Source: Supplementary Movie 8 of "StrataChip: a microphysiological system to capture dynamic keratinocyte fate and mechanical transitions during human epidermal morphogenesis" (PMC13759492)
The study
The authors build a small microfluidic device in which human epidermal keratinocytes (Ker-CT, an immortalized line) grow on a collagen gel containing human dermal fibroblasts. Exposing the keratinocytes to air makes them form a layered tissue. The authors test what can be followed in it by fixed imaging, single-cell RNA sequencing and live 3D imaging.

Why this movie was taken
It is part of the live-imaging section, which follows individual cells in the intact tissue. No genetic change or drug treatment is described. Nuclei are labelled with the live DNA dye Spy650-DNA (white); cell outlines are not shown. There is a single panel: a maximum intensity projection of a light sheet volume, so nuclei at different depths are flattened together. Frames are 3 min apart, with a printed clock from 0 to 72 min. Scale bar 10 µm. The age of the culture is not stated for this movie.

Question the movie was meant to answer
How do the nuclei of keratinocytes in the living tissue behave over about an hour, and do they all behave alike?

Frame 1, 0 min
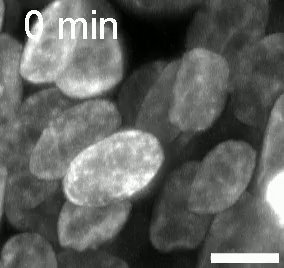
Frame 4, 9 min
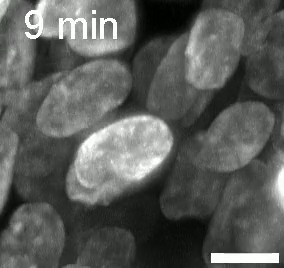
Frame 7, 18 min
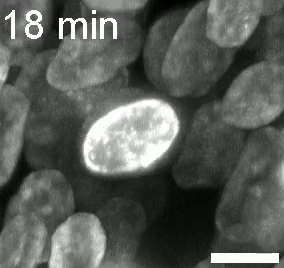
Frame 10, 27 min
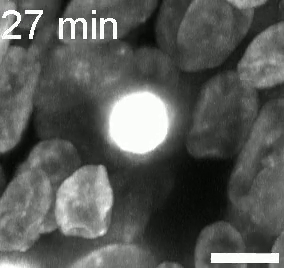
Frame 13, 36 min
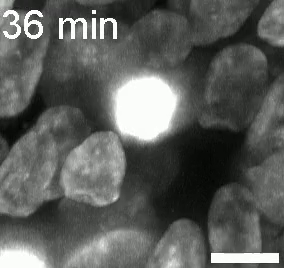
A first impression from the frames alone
DNA signal rises at near-constant outline, then the nucleus collapses within about two intervals. Between 15 and 18 min the nucleus brightens steeply while its projected outline barely changes. It is saturated and shortening at 21 min and round at 24 min. In-plane shrinkage therefore cannot explain the first rise. Possible causes are loss of volume by thinning in depth, a sudden increase in dye entry or binding, or chromatin reorganisation. The order could point to a permeability or binding change that precedes mechanical collapse.

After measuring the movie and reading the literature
A skin nucleus brightens just before it collapses
In living lab-grown human epidermis, the one nucleus whose collapse was filmed from the start brightened modestly about one 3-minute frame before its outline shrank and rounded, probably the opening of the nuclear condensation already known in dying skin cells.

One nucleus, one event, one movie: that is the whole basis. What would decide the cause (true volume, unclipped summed signal, a histone reporter, an impermeant dye) cannot be measured here.

The movie follows nuclei in living, layered human keratinocytes. The central oval nucleus is steady to 12 min. Its display brightness then rises about 5% from 12 to 15 min, 7-8% from 15 to 18 min, and is almost fully clipped at 21 min. Its outline, traced at the steepest edge, is 113 um2 at 15 min and 117 at 18, then 94 and 75 at 21 and 24 min as it rounds up. A second fit also gives +3% for 15-18 min. Uniform shrinkage giving that rise would have cut the area by about 4%, against 2% noise. So a real rise does precede in-plane shrinkage. But it is modest, the earlier 12-15 min step came with a 4-5% smaller area, and the steep step coincides with the collapse. Lighting is excluded: the field and two neighbours stay flat.

The internal pattern also changes. Frame-to-frame correlation falls from about 0.9 to 0.67 at 15-18 min, while two neighbours give 0.90 and 0.94. Simulated brightening with clipping lowers it by at most 0.05, so extra dye alone does not account for it. Against a whole-nucleus rearrangement: the upper part changes little (0.87 to 0.83) and granularity does not rise. A tilt of the nucleus could contribute. I favour chromatin rearrangement at the start of condensation at 0.5, an inference; dye entry (0.2) and thinning in depth (0.15) stay open.

The source paper presents the movie as nuclear degradation in cornification and, in the passages read, does not measure the order. Its Fig. 4d could not be opened. The larger sequence is known. In a human epidermal equivalent imaged every 3 min, nuclei shrink in plane, brighten with Hoechst and then leak. In rat keratinocytes volume falls by two thirds, though the histone signal decreases rather than rises. In mouse granular cells Hoechst rises over 100 min before it is lost. Permeability is reported to rise in this kind of death.

What is left as new is a lead of 3-6 min of brightening and pattern change over outline change, in 1 of 1 nucleus. No other movie can test it. Cornification is likely (0.65), but apoptosis and light or dye damage are not excluded.

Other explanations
1. Dye entry or binding jump (the first reader's lead). For: brightness of this nucleus alone rises; permeability is reported to rise in isolated granular cells after calcium (PMC10744242). Against: pure gain with clipping reproduces only a small part of the pattern change, but gain could act together with rearrangement. About 0.2.
2. Thinning in depth at fixed outline. An 8% rise needs only about 8% thinning, invisible here. Against: published cornifying nuclei expand in z early on. About 0.15.
3. Tilting or rolling of the nucleus, changing what the projection shows. For: pattern change is uneven and the short axis grows slightly. Against: outline barely changes from 15 to 18 min. About 0.08 as cause of the brightening.
4. Isotropic shrinkage below detection. Predicts area x0.956 for a 7% rise; observed x1.03 with about 2% noise per frame. Disfavoured for 15-18 min, open for 12-15 min. About 0.05.
5. Better light or overlap. Neighbours flat; maximum projection does not add overlapping nuclei. About 0.02.
Type of death: apoptosis or light/dye damage together about 0.35; a related dye, SiR-Hoechst, is reported to cause DNA damage responses (PMC5962532, abstract only).

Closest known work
Nearest: PMC7099034 (opened). Live 3-min imaging of cornification in a human epidermal equivalent with Hoechst 33258: nuclei expand in z, shrink in xy, Hoechst increases on flattening, DNA leaks, signal fades. Same: brightening, in-plane shrinkage, minutes timescale. Left as new: brightening and pattern change about one frame before in-plane shrinkage, in one nucleus.
PMC8184862 (opened): rat keratinocytes, H2B-mCherry and lamin A; volume falls 68.5% on average, quickly (within 40 min), before content is lost. Same: abrupt collapse. Differs: 15-20 min sampling, no live DNA dye, and no early brightening: H2B signal decreases in shrunken nuclei, which goes against a universal rise.
PMC5919969 (opened): Hoechst 33342 in granular cells rises over 100 min, then disappears; read as condensation. Differs: far slower.
PMC10744242 (opened): review of granular cell death, with permeability rise after calcium.
PMC8184882, PMC5962532 (abstracts only): Hoechst rise as a condensation assay; SiR-Hoechst DNA damage.

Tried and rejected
Fixed-threshold areas merge with neighbours and swell with brightness; replaced by steepest edge. Ellipse model unusable after saturation. Band-pass texture strength: no change before saturation, against a granularity increase. Two-thirds of the neighbour correlations first computed include a nuclear edge (upper-left nucleus) and are not used for texture. Pure gain plus clip control: does not explain the whole pattern change. Upper-half patch: only a weak fall, against a whole-nucleus rearrangement. Haze sectors: no clear leak. Movie 2 search: no traceable repeat.

